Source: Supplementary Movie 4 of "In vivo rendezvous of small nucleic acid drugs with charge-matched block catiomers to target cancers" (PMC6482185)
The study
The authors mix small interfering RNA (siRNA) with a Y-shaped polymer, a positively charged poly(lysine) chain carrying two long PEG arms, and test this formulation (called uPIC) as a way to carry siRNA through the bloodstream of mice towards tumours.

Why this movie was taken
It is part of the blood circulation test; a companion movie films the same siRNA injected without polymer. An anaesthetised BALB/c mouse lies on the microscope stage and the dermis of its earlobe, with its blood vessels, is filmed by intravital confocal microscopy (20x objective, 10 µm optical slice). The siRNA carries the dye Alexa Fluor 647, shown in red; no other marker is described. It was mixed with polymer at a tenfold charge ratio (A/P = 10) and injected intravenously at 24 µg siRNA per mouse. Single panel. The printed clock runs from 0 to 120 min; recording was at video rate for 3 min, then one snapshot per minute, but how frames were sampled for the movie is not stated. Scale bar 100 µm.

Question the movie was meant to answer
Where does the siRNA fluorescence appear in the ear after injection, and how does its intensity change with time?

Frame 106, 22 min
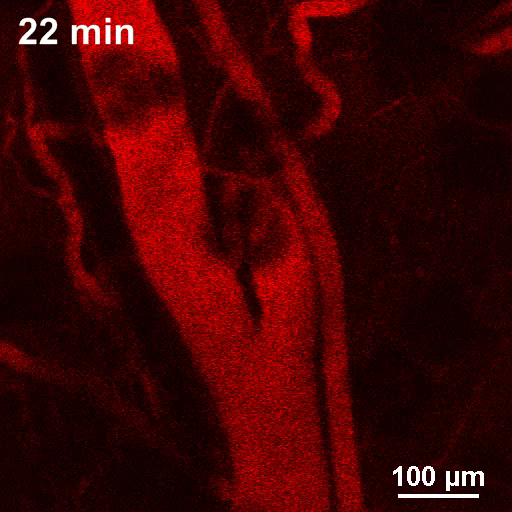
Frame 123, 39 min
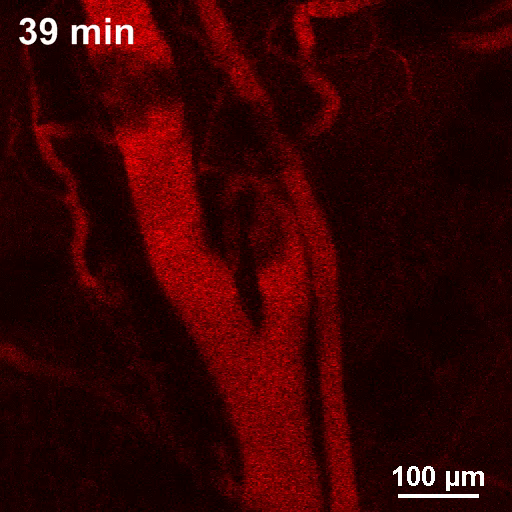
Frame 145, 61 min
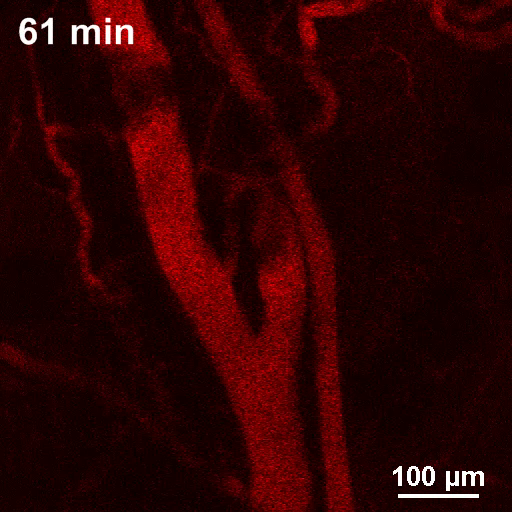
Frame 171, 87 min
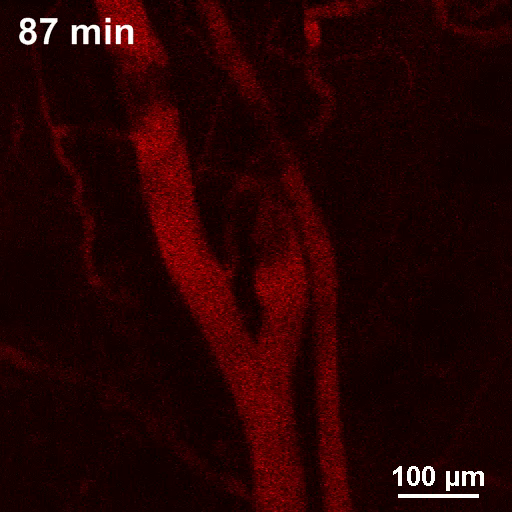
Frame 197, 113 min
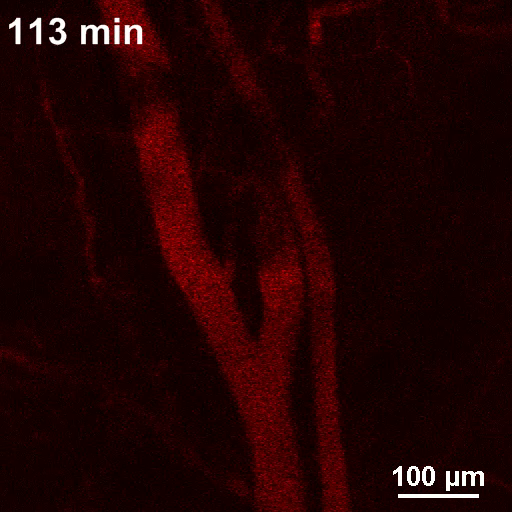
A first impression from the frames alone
The vein loses about half its width over 100 min while the arteriole keeps its calibre, and the shrinkage looks one-sided. Seen: the trunk narrows from roughly 120 to 55-60 µm, mostly before 87 min, while the adjacent arteriole keeps nearly the same width. In the upper limb, the wall away from the arteriole appears to move in most, while the wall facing the wedge moves little. The fine vessel on the far side is carried inward with it. Known: veins are thin-walled and compliant, and paired vessels can share connective tissue. Inference: filling pressure falls or venous tone rises under anaesthesia or cooling, and the arteriole-side wall may be tethered. A smaller venous cross-section also means that ear blood flow or volume is changing during a measurement treated as pure pharmacokinetics.

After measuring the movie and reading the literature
Ear vein narrows by half, artery does not
In two of two long films of the polymer-carried siRNA, the large ear vein of the anaesthetised mouse first swelled slightly for about 15 minutes and then shrank to about half its width, while the small artery beside it did not narrow during that shrinkage; the cause was not tested.

What could not be tested comes first: there is no z-stack, temperature, pressure or vehicle record, so the cause is open and true vessel diameter rests on indirect arguments.

The large ear vein does lose about half its width. The trunk goes from about 108 µm in the first two minutes to 120 µm near 13-16 min and then to about 62 µm; all four vein sections measured behave alike, though the right limb is noisier. After 22 min the trunk follows a decay with a time constant of 28 min. The artery, which fills first, stays at 25-28 µm. The first reader missed the early swelling.

The shrinkage is one-sided only in the upper limb. In both trunk sections both walls come in and the artery-facing wall travels furthest, 27 px against 20-22. The artery is itself drawn about 11 px towards the vein and the gap opens, while distant capillaries move 0-4 px. Anchoring by the artery is not supported.

Could the optical slice have slid off the vein? Part of the evidence says the depth did change: small vessels come into focus at 10-16 min, and the upper artery dims to about 0.7 of the vein's brightness. But halving a round 120 µm vein needs about 50 µm of shift, which a 27 µm artery would not survive at full width, and the left vein walls become sharper, not blurrier, as the vein narrows; the right walls are mixed. I put real narrowing at about 80 %.

It repeats in Movie 5, the only other film with a lit vein beyond 15 min: 118 to 127 to 57 µm, with the peak near 13 min. Its artery, however, narrowed about 20 % at 3-9 min, before the vein, and then held. Movie 2 stops at 15 min and shows no swelling. In Movie 3, siRNA alone, only the vein's shadow can be followed; it shrinks 13-23 %, by an indirect measure.

Whether filling fell, tone rose, the ear cooled or the polymer acted cannot be told. The plain expectation is a general effect of long anaesthesia and handling, although the nearest paper opened found paw perfusion steady to 40 min under isoflurane. The source shows the narrower vein in Fig. 3d without comment; Supplementary Figs 6 and 7 plot intensity only. Its half-life is probably safe: a central region gives 111-117 min, near its ~110, whereas a fixed whole-width region gives 61-65. This is a sound but ordinary observation with one practical lesson: where to place the measuring region.

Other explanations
1. Slice leaving the vein midline, main cause about 0.15. For: new small vessels in focus at 10-16 min; upper arteriole dims to about 0.7 of the vein; early walls are blurred, so the early widening may be partly a depth effect; a flattened vein would need only a small shift. Against: a round 120 µm vein needs about 50 µm of shift to halve, which a 27 µm arteriole would not survive at full width; left walls sharpen; neighbours are dragged inward; repeated in Movie 5.
2. Fading moving the threshold, <0.05. Against: half-maximum edges, and the arteriole fades at least as much without narrowing; no saturated pixels in sampled cores.
3. Drift or zoom, <0.02 here. Far capillaries 0-4 px. Movie 5 does shift: its right capillary moves about -10 px early and back by about +4, too little for a 100 px width loss.
4. Polymer effect (dilatation then constriction), about 0.15-0.2 as a contributor. For: 2 of 2 long uPIC movies peak near 13-16 min; the naked-siRNA shadow narrows less (half-depth 64 -> 49-50 px, rims 89 -> 78, about 10 to 85 min). Against: the shadow is not the lumen (64 px shadow, 86 px lumen minutes earlier), contrast is near zero late, n = 1, and it too narrows without polymer; Movie 2, with polymer, shows no widening by 15 min.
5. Tethering: opposite wall behaviour in the trunk.

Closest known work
PMC6482185 (source, opened): narrowing visible in Fig. 3c,d, not described. 
Nearest, PMC3878498 (opened): mouse paw skin perfusion by laser Doppler under isoflurane rises slightly from 10 to 20 min, then is steady to 40 min with temperature held. Same: anaesthetised mouse skin, early rise. Differs: perfusion, paw, shorter, no late fall; it speaks mildly against isoflurane alone. 
PMC4188025 (opened): 1.5 % isoflurane lowers arterial pressure and vasomotion is rare in ear arterioles of anaesthetised mice; no venous time course in the passages read. 
PMC6048163 (opened): ear dermis diameter, leakage and flow by vessel class after VEGFA; ketamine-xylazine; no slow venous halving in the passages read. 
PMC3581585 (opened): ear dermis under 1.5 % isoflurane with controlled temperature; no diameter time course in the passages read. 
PMC2367052 (abstract only): free poly-L-lysine causes paw oedema, histamine release and nitric oxide formation; a lead for rival 4, different polymer. 
Left as new: only the measured time course of one vein class in two movies. That veins change calibre with filling, cooling and anaesthesia is established knowledge.

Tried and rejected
Landmark matching: the top-right patch lost correlation as other capillaries came into focus, the tortuous top vessel likewise late on, and the lower-right patch contained the printed scale bar; all set aside. In a check the column labelled art y60 was in fact measured at y205-225; a check replaces it and shows the upper arteriole dimming, which my first report did not mention. Arteriole fits failed at y215 (one group) and y260 (two groups), where it touches a vein limb. First Movie 3 edge finder caught the wrong vessel; replaced by straightened profiles that recover the lit lumen, 84-86 px. Movie 5 vein widths at frames 5-11 are invalid (vein filling). Movie 5's arteriole: 55-58 px at 0-3 min, falling to 35-48 px between 3 and 19 min, then 41-49 px throughout the vein's narrowing (one failed fit at 46-52). So it narrowed about 20 % early, before the vein did; strict arteriolar constancy holds in 1 of 2 movies. Ten title-and-abstract searches found no report of this time course.

